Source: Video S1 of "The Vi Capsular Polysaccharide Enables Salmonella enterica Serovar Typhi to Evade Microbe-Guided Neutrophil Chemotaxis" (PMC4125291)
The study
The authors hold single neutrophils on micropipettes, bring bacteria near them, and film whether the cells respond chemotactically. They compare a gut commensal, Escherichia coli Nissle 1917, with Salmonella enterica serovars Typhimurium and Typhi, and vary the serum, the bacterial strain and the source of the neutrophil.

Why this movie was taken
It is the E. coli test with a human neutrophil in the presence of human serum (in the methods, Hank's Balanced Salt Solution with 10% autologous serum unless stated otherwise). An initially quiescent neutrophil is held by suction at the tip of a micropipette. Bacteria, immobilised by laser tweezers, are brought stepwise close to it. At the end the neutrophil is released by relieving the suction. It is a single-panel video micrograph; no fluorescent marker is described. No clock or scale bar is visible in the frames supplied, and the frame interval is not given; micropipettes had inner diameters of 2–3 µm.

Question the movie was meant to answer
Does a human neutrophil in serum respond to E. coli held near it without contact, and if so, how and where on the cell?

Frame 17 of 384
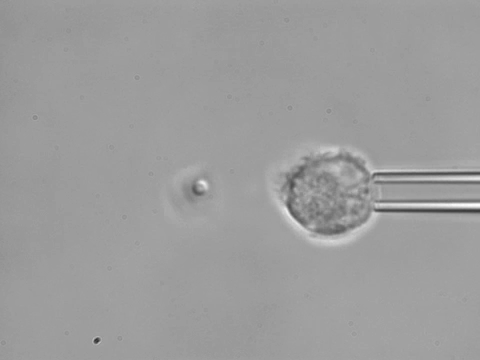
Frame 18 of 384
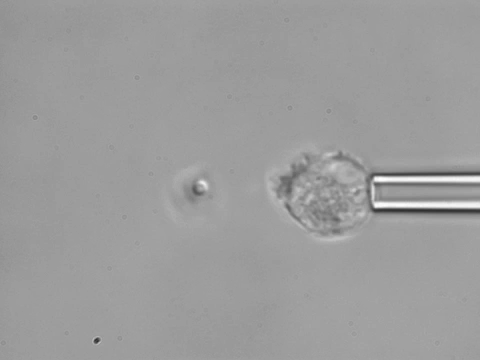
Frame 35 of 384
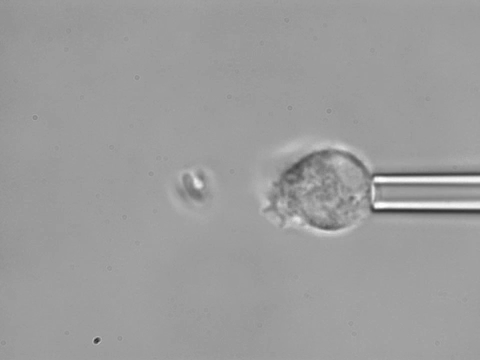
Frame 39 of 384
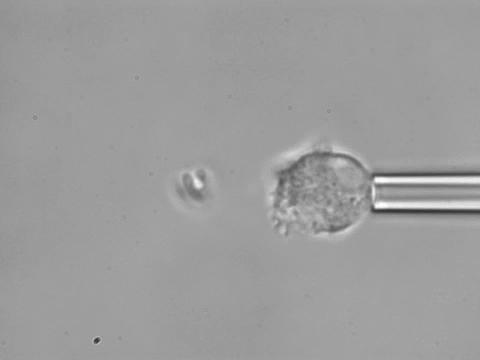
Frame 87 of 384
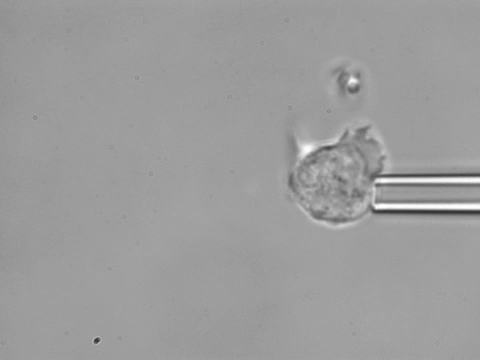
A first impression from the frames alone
One held cell repeatedly re-aims fronts at non-contacting bacteria. Seen: ruffles and pseudopods form toward bacteria held about a quarter to one cell diameter away. They appear on the pipette-opposed face (17-39), one flank (87-99), the opposite flank (149, 187-198) and the first flank again (230-241). A gap is visible throughout. Inference: a diffusible cue steers the cell. C5a generated in serum is a known candidate, but it is not measured here. Aim is approximate, and some turns began before the source moved.

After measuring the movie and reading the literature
Held neutrophil re-aims at nearby bacteria, with lag
In one filmed white blood cell, all four placements of E. coli that never touched it ended with an arm aimed at the bacteria, as the paper reports, but after the three flank placements this took roughly 40 s and the aim sometimes drifted off while the bacteria stayed still.

A human neutrophil held by a pipette in serum aimed ruffled fronts at E. coli that it did not touch at 4 of 4 placements, in one cell of one movie. The needed controls of an empty trap, random source positions and C5a or formyl peptide receptor blockade with E. coli cannot be run from these files, so the cause is untested here.

I measured front and bacterial angle frame by frame. The front came within 45 degrees at frames 18, 75, 146 and 232 for the free face, top, bottom and top. The gap stayed open in these epochs (minimum 12 px, cell diameter about 98 px). After the three flank placements alignment took 19, 22 and 20 frames, roughly 40 s if the Fig. 1A stamps imply 2 s per frame (inference).

Several measurements count against tight steering. Only 55% of 221 near-source frames were within 45 degrees and 25% were more than 135 degrees off. The zero-lag shift test gives p=0.069. The lagged cosine of 0.66 at 23 frames (mirrored front -0.50) was chosen after the fact. In 2 of 4 placements the front drifted away from a stationary source. After the first flank move it grew on the far side before turning. The cell was already ruffled before the bacteria came near.

In S2 (S. Typhimurium) 5 of 5 vertical relocations were followed, lagged cosine 0.90, although the last, left placement stayed mostly 40-60 degrees off and the zero-lag test was p=0.455. In S6 (non-capsulated S. Typhi) pseudopods were large and several were aimed, others not, by eye. In heat-inactivated serum 2 of 2 cells stayed round (S4 measured; S5 by eye). Capsulated S. Typhi (S3) evoked small ruffles without evident aiming.

The best explanation is a serum-dependent cue from the bacteria, most likely C5a. The paper tests C5a, C5aR and C3 with Salmonella. For E. coli its single-cell test is serum heating, so C5a in this movie is inference.

The finding is in the source paper. The text says the pseudopod 'responded quickly' to relocation, and Fig. 1A shows this cell aimed at the same four placements. The same assay gave relocation responses to zymosan (PMC3551912) and Coccidioides (PMC4466529), and a typical lag of about 60 s (PMC5445147). What is left is the drift from a stationary source, a single-cell, single-plane remark.

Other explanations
1. Spontaneous front rotation that happens to meet the source: about 5% as the full account. For: drift at frames 40-50 and 160-180 with a fixed source; a front already present before the source was near; zero-lag p=0.069 in S1, 0.455 in S2. Against: 4 of 4 placements end aligned, lagged cosine 0.66 against -0.50 mirrored, S2 5 of 5 vertical moves, S4 cell round. It probably contributes to the drift.
2. Laser heating or trap force: about 1%. For: no empty-trap control was found in the movie list or text passages I read. Against: trapped bacteria in heat-inactivated serum (S4, S5) evoke no front and trapped capsulated S. Typhi (S3) no evident aiming; pipette-held bacteria also evoke responses (Fig. S4A).
3. Formyl peptides as main cue: about 2%. Against: no response in heat-inactivated serum (S4, S5). For: no receptor blockade in the single-cell assay.
4. Image artefact: about 1%. No duplicate frames. Focus changes after about frame 236 make the last placement weakest.
5. Operator following the front with the trap: about 1%. At the three flank placements the bacteria arrived before the front aligned, twice opposite an existing front.

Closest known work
Nearest: source PMC4125291 (opened): same cell, same result; nothing in the first reader's finding is left as new. PMC3551912, zymosan and serum heating, 2013 (opened, passages): same pipette assay; pseudopod 'responds quickly to relocation'; the old one retracts and a new one forms, without gradual turning. Differs: zymosan; here some rotation through intermediate cortex. PMC4466529, Coccidioides, 2015 (opened, passages): relocation leads to retraction within 1-2 min and a fresh pseudopod toward the target; none in heat-treated serum. Differs: fungus, pipette-held. PMC5445147, chemoattractant theory, 2017 (opened, passages): repositioning to different sides as a routine check, typical lag about 60 s, range 6 s to several minutes; covers the lag seen here. Left over: only the off-target drift under a stationary source, in one cell. PMC3096608, PMC10553818, PMC8595366 (not opened, abstract openings only): pseudopod-cycle and reorientation leads.

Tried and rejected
Two first segmentations gave fronts dominated by the phase halo or a floating centre and were rejected after overlays disagreed with the eye; the pipette-anchored version matched visible fronts in the overlays, except frame 143, a near-round cell. S3 automatic segmentation failed because the pipette was misfound. S4 contours were broken in some frames; the cell is round by eye. First S2 run had the wrong tip and was redone. The zero-lag shift test did not reach 0.05 in S1 (p=0.069) or S2 (p=0.455); lags were scanned after seeing this, so the lagged peaks are descriptive. Another literature search for relocation and front-turning work found no closer case.

